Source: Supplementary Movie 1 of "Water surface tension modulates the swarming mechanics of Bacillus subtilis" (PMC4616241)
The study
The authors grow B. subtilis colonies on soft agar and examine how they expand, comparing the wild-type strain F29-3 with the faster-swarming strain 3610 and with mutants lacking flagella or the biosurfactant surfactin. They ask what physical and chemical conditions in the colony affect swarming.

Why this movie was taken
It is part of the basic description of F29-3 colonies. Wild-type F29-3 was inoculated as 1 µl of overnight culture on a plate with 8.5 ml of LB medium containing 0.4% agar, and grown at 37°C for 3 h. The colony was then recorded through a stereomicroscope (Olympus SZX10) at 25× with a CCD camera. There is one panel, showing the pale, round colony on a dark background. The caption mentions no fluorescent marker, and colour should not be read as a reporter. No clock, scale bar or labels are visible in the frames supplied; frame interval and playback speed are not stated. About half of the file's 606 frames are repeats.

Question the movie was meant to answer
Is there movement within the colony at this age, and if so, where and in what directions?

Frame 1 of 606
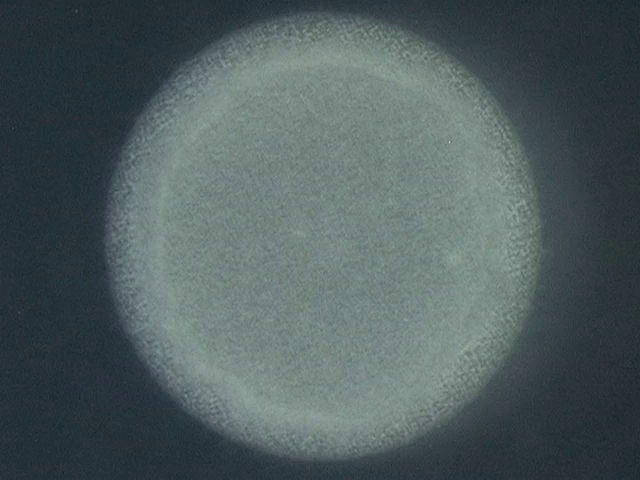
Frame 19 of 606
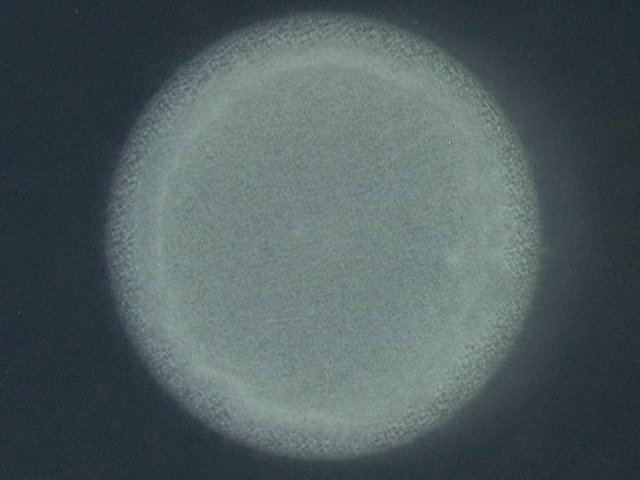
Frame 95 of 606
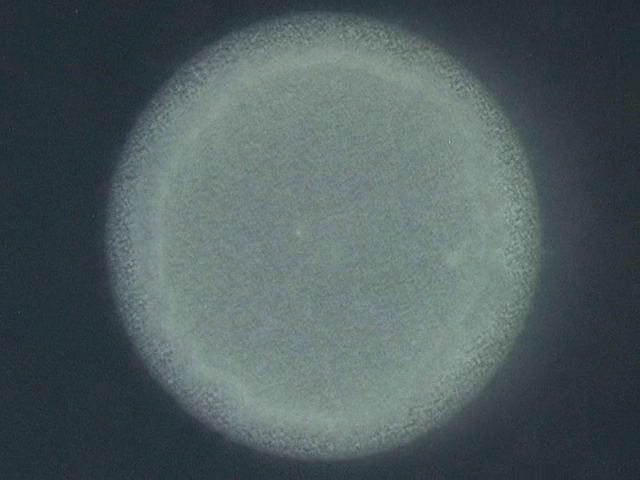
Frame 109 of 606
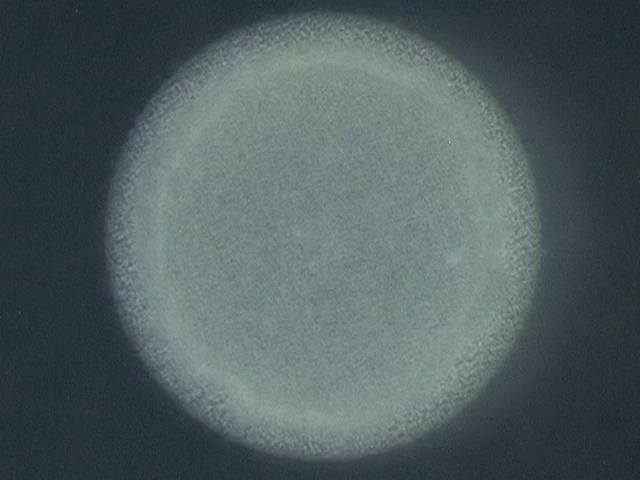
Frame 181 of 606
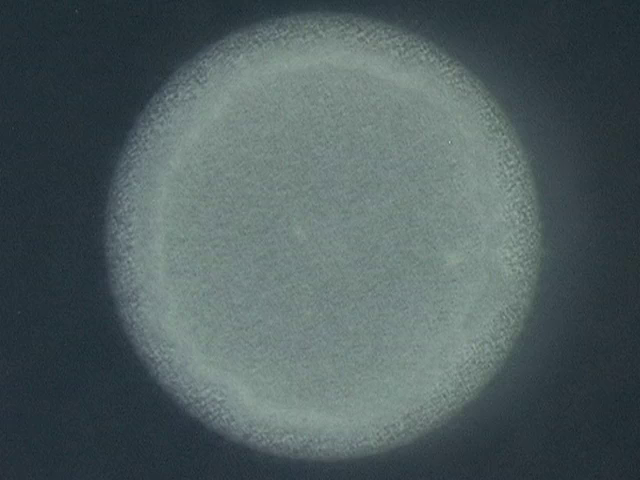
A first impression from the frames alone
Rim keeps renewing its pattern while the colony edge does not advance. Frames: the rim's light and dark patches are replaced between sampled frames all around the colony, while the smooth edge, the inner ring and the pale spot stay in place. No shared outward, inward or circling drift is evident. Inference: groups of motile cells, or stirred fluid, are active in all directions before the film spreads, so expansion would be limited by the fluid edge (surface tension, surfactin, water) rather than by a lack of motility. Established: swarming needs both flagellar motility and a film that can spread.

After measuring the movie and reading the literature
Swarm rim churns while colony edge stays put
In one bacterial colony filmed three hours after inoculation, the grainy rim churns all the way round while the edge shows no movement over a short clip; the source paper already reports this motion and blames water surface tension for the delayed spreading, which the clip itself cannot test.

Before a Bacillus subtilis colony swarms it sits through a lag. Are the cells still during that time, or already moving but held in? The decisive tests, a flagellar mutant or dead cells filmed the same way and a longer recording with a clock, are not among the paper's movies. What follows concerns one colony at 3 h.

What is seen supports the first reader. The rim's grain is replaced within a few kept frames: self-correlation is 0.51 after one, 0.18 after two, about 0.01 after six. I compared frames on either side of each keyframe, where the codec cannot carry a pattern over. The rim beat the empty agar in 49 of 49 boundaries, and rim exceeded centre exceeded inner ring in 12 of 12 sectors. The edge moved 0.04 px against a scatter of 0.06, by a method that recovered a synthetic growth of 1.1 px. Movie 2, at 12 h, repeats the active rim in 24 of 24 boundaries.

Three results limit this. If playback is real time, even the colony's later expansion would give only about half a pixel, so the still edge is weak evidence. The rim pattern has a slight outward shift, 0.016 +- 0.006 px per frame, positive in 7 of 8 sectors. The centre shifts sideways by 0.074 px, unexplained. 'No drift' should read 'very little drift'.

Mechanism is untested in the movie. That flagella drive the motion and that surface tension holds the edge are inferences, supported by the paper's other colonies: diameter is flat to about 4 h, srfA reporter fluorescence appears at 4 h, and surfactin or detergents trigger tendrils where water does not. One inconsistency remains: text and Fig. 3Aa date expansion to hour 3, Fig. 8A later.

The finding is in the paper. It cites this movie for aggregates moving three-dimensionally in all directions, marks motile packs in Fig. 3Ab and concludes that surface tension restricts expansion until surfactin accumulates. Nearest outside work is bead tracking in already spreading B. subtilis swarms, where rim flow was fast when the edge was slow.

What is left is small. The centre is active too, and a quieter ring lies about 50 px inside the edge, at matched brightness 1.48 against 4.97. It is not fully still, and a dense layer hiding motion is as good a reading as stalled cells. In one colony it is a side note. The submitted observation is confirmed, its interpretation partly supported, and both were published with the movie.

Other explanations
1. Camera noise or compression. For: heavily compressed, half the frames repeated. Against: rim above outside in 49 of 49 keyframe boundaries. 0.02.
2. Passive stirring (evaporation, thermal or Marangoni flow) without swimming. For: no mutant movie; small outward shift 0.016 +- 0.006 px per frame and a leftward shift in the centre. Against: the pattern is lost within about 6 frames while net shift is well below a pixel; Movie 2 has active and quiet zones in one field. 0.08.
3. Edge advancing too slowly to see. For: expected move about 0.5 px or less under the stated assumptions; text says expansion starts at hour 3. Against: net 0.04 px, block SD 0.06; Fig. 8A flat to 4 h. 0.25.
4. Expansion limited by cell density or growth rather than the film. For: density rises from 2 to 5 h. Against: surfactants alone provoke tendrils. In the paper's model density acts through surfactin, so it overlaps with the main explanation. 0.25.

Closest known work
Nearest: PMC4616241 (source, opened): same movie, same rim motion, same surface-tension explanation. Left as new: only the measurement and the quieter ring.
PMC4613199 (passages opened): bead velocimetry in B. subtilis swarms; rim flow about 8 um/s when the edge moves about 0.2 um/s, and about 0.5 um/s when the edge reaches 4.6 um/s. Same: internal motion uncoupled from advance. Differs: already spreading colony.
PMC5296600 (passages opened): swirling swarmers confined to about the outer 1 mm; surfactin spreads minutes before buds burst out. Differs: synthetic medium, dendrites.
PMC6491038 (passages opened): theory in which capillarity and fluid supply set front speed while cells move at random. Differs: steady expansion.
PMC6202419 (not opened, seen only in search): layered swarm interior, a lead for the ring.

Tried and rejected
Uniform drift of the rim toward the top left: one image direction in all 8 sectors within keyframe groups but within about 2.5 standard errors of zero in each sector across keyframes, so mainly codec bias. Not fully rejected: a slight outward rim shift (0.016 +- 0.006) and a leftward centre shift (0.074 +- 0.007) remain unexplained.
Centre turnover as camera noise: rejected, above outside in 49 of 49 boundaries and at matched brightness.
Last edge block in a check (-10 px): three frames and a crude detector; replaced by the half-level method.
Movie 2 edge advance: too noisy. Central spot tracking: unreliable.

